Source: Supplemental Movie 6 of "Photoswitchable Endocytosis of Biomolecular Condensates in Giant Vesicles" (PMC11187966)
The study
A cell-free system. The authors put giant unilamellar vesicles (GUVs) containing a light-switchable lipid in contact with droplets (condensates) of the soybean storage protein glycinin, and test how light affects the membrane and its contact with the droplets.

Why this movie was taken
It is an example of one vesicle in contact with more than one condensate. The GUV is made of POPC and azo-PC (1:1); 365 nm UV light switches azo-PC from the trans to the cis form. Green: membrane, labelled with 0.1 mol% Atto-647N-DOPE. Magenta: condensates, labelled with 10 µM sulforhodamine B. Sucrose solution is inside the vesicle and NaCl solution outside. Single-panel confocal view with both colours overlaid. A label at the top marks the period of UV irradiation. The printed clock runs from 00:00 to 00:59, read as min:s. Scale bar 5 µm.

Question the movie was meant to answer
Do the vesicle, its membrane and its contacts with the condensates change when UV light is on, and if so how, how soon, and is it the same for each condensate?

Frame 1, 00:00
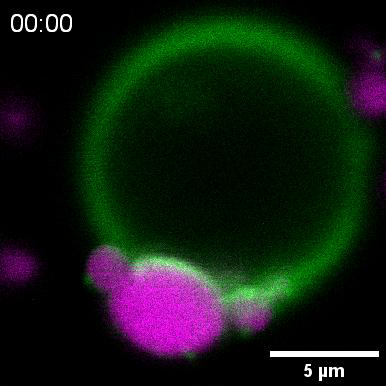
The system is a cell-free model of how a membrane and a liquid protein droplet shape each other. Glycinin separates from salt solution into condensates that can wet a lipid bilayer. How far each one spreads depends on its adhesion to the membrane balanced against condensate surface tension, membrane tension and bending stiffness, and on how much spare membrane is available (PMC10203268). Azo-PC makes up half of this bilayer, and its straight trans tail kinks in the cis form. In other azo-PC membranes, UV enlarges the area per lipid and softens the bilayer (PMC10625111), so the experiment asks whether such a change alters wetting.

No UV label is showing, so azo-PC is presumably mostly trans. The vesicle, about 12 µm across in this section, is nearly round away from its contacts, with no obvious large folds or buds. A condensate about 5 µm wide already adheres and indents the membrane toward the lumen, but its centre lies about 1 µm outside the vesicle outline and membrane covers only some 40% of its edge. A smaller condensate, about 2 µm wide, abuts it on one side, another touches the vesicle on the other, and one more lies at the far upper flank. Atto-DOPE is brighter along the lower contacts, perhaps from locally folded membrane, a sharper optical section there or a changed dye environment; the broad, hazy rim elsewhere suggests an oblique section, so the true diameter is probably larger.

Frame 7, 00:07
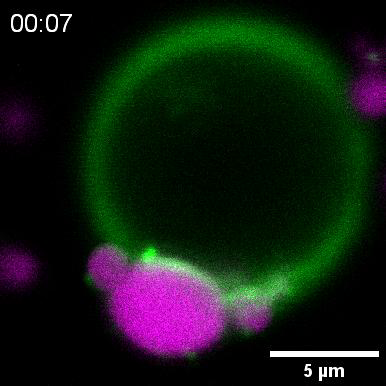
Before any UV, the vesicle and its wetting stay steady, apart from one mobile piece of membrane at the main contact. Within the first second or so, a compact Atto-DOPE-rich spot appears where the large condensate indents the vesicle, near the smaller side condensate. It shifts back and forth by roughly a micrometre along the interface, and by 00:07 it stands slightly proud of it on the lumenal side. Its brightness suggests several bilayers packed below the resolution limit, probably a small bud, folded tube or attached vesicle. Its movement fits a fluid membrane rather than a fixed defect. It may have drifted into the optical section rather than formed here, and a single plane cannot show whether it remains connected to the GUV.

The large condensate keeps its indentation and contact extent, and the smaller ones hold their places without merging with it. With no UV label showing, this spot cannot be credited to azo-PC switching; the interval sets the baseline for judging a light response.

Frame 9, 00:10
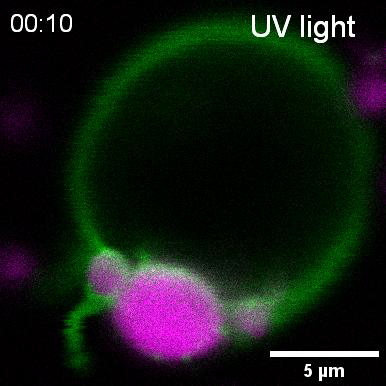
UV sets off a membrane response within about a second: the bilayer gains slack, and some of it leaves the vesicle as a protrusion. At 00:09, the first frame with the UV label, the flank above the small side condensate is flattened while the opposite flank bulges, and an Atto-DOPE-labelled tube already projects outward below that condensate; fine striping in this frame also crosses free condensates and is a scanning disturbance. By 00:10 the contour is smooth and about 0.8 µm wider on that flank, while the tube has bent and reaches roughly 4 µm. This fits trans-to-cis switching enlarging the area per lipid faster than the enclosed volume can adjust; azo-PC vesicles without condensates also bud within seconds of UV (PMC10625111). The tube may have grown from the faint membrane spot seen there before UV, or partly swung into the plane.

The contacts begin to change together, to different extents. Membrane now outlines nearly all of the small side condensate, suggesting that slack lets adhesion wrap it. Around the large condensate it has spread onto the flank facing that neighbour, covering over half of the edge instead of about 40%. The condensate on the other side changes least. The bright lumenal spot fades, through membrane release or a focus shift.

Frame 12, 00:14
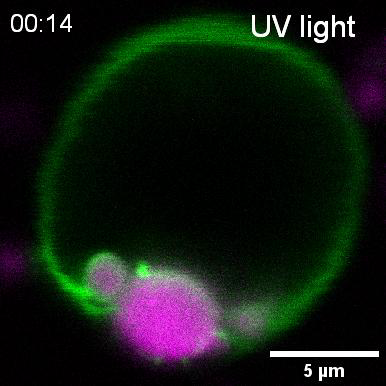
The vesicle spends its UV-generated spare membrane on taking in the condensates, most completely the small side one. The tube is gone by 00:11, leaving a short loop about 2 µm wide. By 00:12, Atto-DOPE-rich membrane gathers around the condensate's outer side, and by 00:14 the flank has bulged out about 1.4 µm and passes outside it. The condensate hardly moves; the membrane advances around it, leaving it ringed by its own rim inside the vesicle outline. Adhesion probably drives this wrapping, now that the extra area makes it affordable. Haze outside the flank at 00:10 suggests the bulge began out of plane, so the tube was probably reabsorbed into it, as buds are in other azo-PC vesicles (PMC10625111), though it could have swung away. One section cannot show whether a neck stays open to the outside.

The large condensate sinks in too: its centre crosses to the inside of the vesicle outline by 00:14 and membrane follows almost two thirds of its edge, leaving its far side exposed. The condensate on the other side comes to lie on the outline. Free condensates away from the vesicle dim over the same seconds, so the plane has shifted, which probably explains that condensate's dimmer look and adds to the apparent widening. The lumenal spot returns, favouring a focus shift over membrane release for its earlier fading.

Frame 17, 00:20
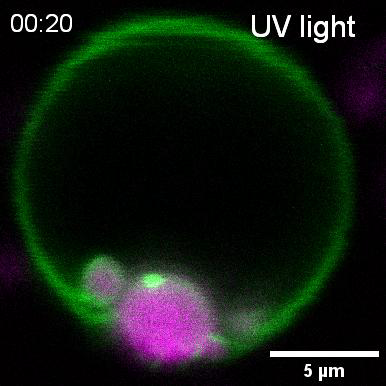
The vesicle finishes taking in the condensates and then holds, with its membrane loose and undulating. The large condensate sinks further, its centre about 1.4 µm inside the outline by 00:18, and membrane now follows roughly 70% of its edge; little changes after that, so wrapping seems to have reached a plateau about 10 s into UV. The small side condensate keeps its complete rim, with folded membrane still beside it. The dim condensate on the other side lies just inside the outline, possibly coated by membrane but blurred by focus.

The upper flank wavers from frame to frame, with flattened and kinked stretches at 00:16 and 00:19 that are smooth again by 00:20. This fits a bilayer with low tension and spare area, where thermal fluctuations are no longer pulled flat. The GUV body also shifts about 1 µm toward the wrapped side condensate, mostly by 00:18, while the large condensate barely moves, so drift of the whole sample is unlikely; the vesicle probably leans or rolls about its contacts. Its section widens from about 13.9 to 14.9 µm as the rim sharpens, so the plane probably lies nearer the equator and the widening is not all new membrane. The lumenal spot fades to haze, then reappears at 00:20 against the large condensate's dome, consistent with mobile membrane moving through the plane.

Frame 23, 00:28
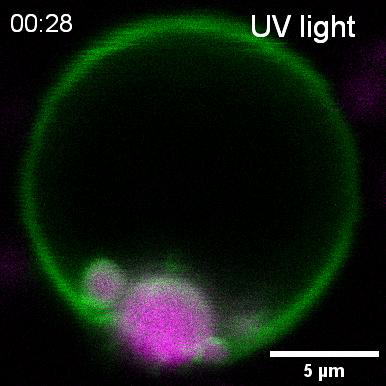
The light response has settled: about 19 s into UV, the vesicle keeps its new arrangement with little further engulfment. The small side condensate stays fully ringed by membrane, and the large one stays deep in the vesicle with its far side still exposed, so continued illumination appears to hold the contacts rather than advance them. Faint membrane haze along the large one's lower flank extends slightly, which could be slow spreading or focus. Azo-PC has probably reached its photostationary mix of cis and trans, leaving no further area gain to drive wrapping. The GUV contour still wavers mildly and shifts back by roughly 0.4 µm, away from the wrapped condensate, as expected for a slack membrane pivoting on fixed contacts.

A condensate about 1 µm wide at the large one's other edge stands out by 00:28, with an Atto-DOPE arc over its lumenal side that has been present throughout this interval. The arc suggests partial wrapping, although the plane chosen decides how well it shows.

The lumenal membrane piece moves into the cleft between condensates at 00:22, fades, returns to the dome at 00:25, looks elongated at 00:27, then fades above it. Its repeated return suggests a tethered tube or bud, although scan-time motion could stretch it.

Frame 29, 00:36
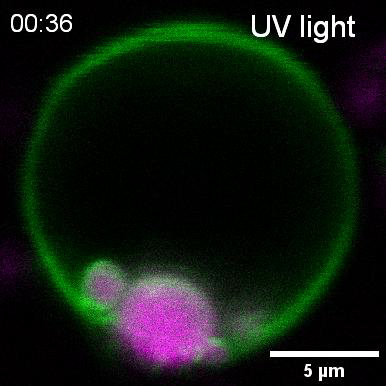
The vesicle holds its wrapped state through another 8 s of UV, which supports the idea that the light-driven area gain is complete and adhesion, tension and bending are close to balance. The small side condensate keeps its full membrane rim and the folded membrane beside it, and the large one stays deeply set with membrane along about 70% of its edge, so the difference between them persists without further engulfment or retreat.

The free membrane remains slack. The upper cap dips by about 0.4 µm at 00:29, recovers by 00:33, and is flattened again at 00:36 while the vesicle's width hardly changes. Such reversible shape changes fit undulations at low tension better than steady shrinkage.

The tiny condensate at the large one's other edge keeps its Atto-DOPE arc on the lumenal side throughout, consistent with partial wrapping. The lumenal membrane piece, by contrast, does not return as a distinct spot after 00:28; it may be out of plane, detached or absorbed into the bilayer.

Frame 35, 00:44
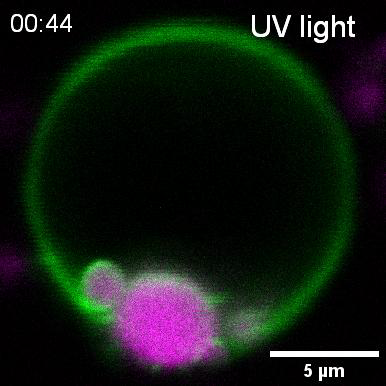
The vesicle stays in its wrapped, slack state through another 8 s of UV, now about 35 s into illumination, with no clear further engulfment or retreat. The membrane still rings the small side condensate, and the large one stays deeply set without fusing with its neighbour. Such persistence fits a light-driven area gain that is already spent, although a slow rearrangement outside this plane would be missed. The upper cap rounds out again after its flattening at 00:36, another reversible, low-tension undulation. The GUV section narrows by about 0.3 µm while free condensates slowly brighten, so a drifting focal plane is more likely than membrane loss.

The one clear new feature is mobile membrane: at 00:44 an Atto-DOPE-rich patch appears on the lumenal shoulder of the large condensate, on the side away from the wrapped one. Its broken, streaky outline suggests that it moves while being scanned, as a tethered bud or thin tube might. If it is the earlier lumenal piece, it was out of plane after 00:28 rather than absorbed, but one section cannot establish its identity or attachment.

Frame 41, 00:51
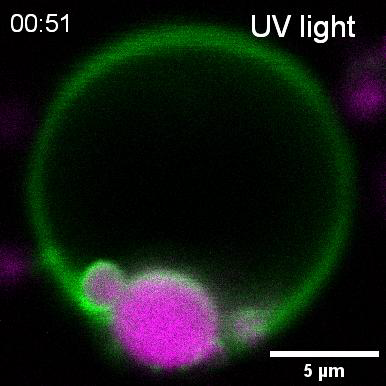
The vesicle keeps its wrapped, slack shape through about 42 s of UV, so the contacts again hold without clear further engulfment or retreat. Membrane still rings the small side condensate, and the large one stays deeply set without fusing with its neighbour. The upper cap wavers by only a few tenths of a micrometre, with a brief flattening of its shoulder around 00:50, again consistent with low-tension undulation.

The Atto-DOPE-rich patch on the large condensate's shoulder has faded by 00:45, so it was transient in this plane, as expected for a mobile tube or bud. A different compact bright spot becomes clearer on the flank just above the wrapped condensate and stays near there through 00:51. It may be a small fold or bud storing spare membrane, but its connection to the bilayer is unresolved.

The GUV section narrows by another 0.3 µm, the rim thickens, and the dim condensate on the other side brightens together with free condensates that carry no membrane response. A slow focal drift explains all of these, so that condensate's sharper look inside its membrane haze is weak evidence for a coat. Its centre now lies only slightly inside the outline.

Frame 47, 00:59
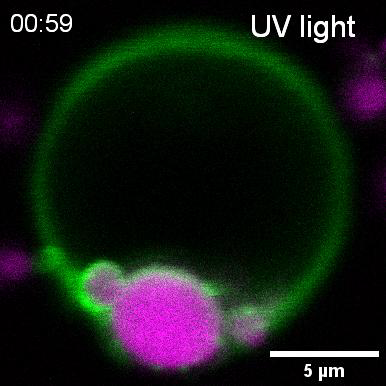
The vesicle ends the movie wrapped and slack, after about 50 s of UV: its membrane still rings the small side condensate, and the large one stays deep in the vesicle, its centre about 1 µm inside the outline with its far side still exposed. Because UV stays on, this vesicle's reversibility on returning azo-PC to trans remains untested.

Mobile membrane returns to the large condensate's shoulder as a faint Atto-DOPE streak at 00:54, becomes clearer by 00:55 and shifts along that side through 00:59. Its return to this site favours a tethered tube or bud over a freely diffusing vesicle. The bright flank spot above the wrapped condensate also persists, probably a fold holding spare membrane.

The tiny condensate at the large one's edge fades from this plane around 00:55. The GUV outline narrows by a further 0.3 µm while outlying condensates brighten nearly to their pre-UV level. The tiny condensate was also unseen at that level before UV, so it has probably left focus rather than fused. The dim condensate on the other side now lies about on the outline, so its wrapping remains unproven.

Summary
Glycinin condensates adhere to the vesicle, and how far its bilayer spreads over them depends on adhesion balanced against tension, bending and spare area. Before UV (00:00–00:08), the nearly round vesicle touches several condensates, which remain mostly outside. With UV on from 00:09, it shows a flattened flank and an outward tube about 4 µm long at 00:10, which collapses into a loop by 00:11. This fits trans-to-cis azo-PC switching enlarging membrane area; at up to 50% azo-PC, other work found gains of up to about 20%, none in pure POPC, and buds that are later reabsorbed (PMC10625111). By 00:14 the flank has passed outside the small side condensate, which is ringed by membrane. The large condensate sinks in over the same seconds: its centre goes from about 0.9 µm outside the vesicle outline to 0.4 µm inside at 00:14 and 1.4 µm at 00:18, and membrane spreads from about 40% to 70% of its edge. The arrangement then holds to 00:59 with slow undulations.

Free condensates dim after UV onset and slowly recover, so the focal plane shifted and returned. By 00:59 they are nearly as bright as before UV, yet the large condensate's centre is still 1 µm inside, so refocusing alone is unlikely to explain its uptake.

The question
Partly answered. The membrane and its contacts change within about a second of the UV label: slack, a tube and spreading contacts at 00:09–00:10, wrapping by 00:14–00:18, then a plateau. All three touching condensates respond, in different degree. The small side one is ringed in this plane, the large one is deeply enclosed but still partly exposed, and the one on the other side moves just inside the outline, then lies on it again by 00:59, with wrapping unproven. The vesicle section widens from about 12.0 to 14.9 µm, then narrows to 13.8 µm. That is more than the known area gain would give, so a plane nearer the equator or flattening must contribute. One plane cannot prove complete engulfment. This vesicle has no UV-off period or azo-PC-free control, but in the paper's other movies similar contacts retreat within seconds of blue light.

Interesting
First, the tube lasts only a second or two before the flank bulges at the same site. Spare area may form a tube first, then be pulled back by adhesion to wrap the condensate. I am moderately confident, since the tube could have swung out of plane. In the paper's movie of condensate-free vesicles, UV protrusions point mostly inward, so the condensate might affect the tube's direction. Fast volumetric imaging with graded UV doses would test this.

Second, the touching side and large condensates never visibly fuse in this plane, even before UV when no membrane is evident between them, so UV-driven wrapping cannot be the whole reason. Glycinin droplets relax at about 10 s per µm (PMC10203268), which would be slow but noticeable over a minute at this size. Afterwards, membrane drawn between them could block coalescence, as wrapped condensates show there. Confidence is low. Differently labelled condensates and membrane-free pairs under the same UV would separate these.

Third, Atto-DOPE stays concentrated beside the wrapped condensate and in mobile patches at the large one's shoulder. These may be folds or tubes storing leftover area; I am fairly confident of excess membrane, less of its shape. Super-resolution imaging, a second membrane dye to check for dye effects, and switching back with blue light to see whether they retract would help.

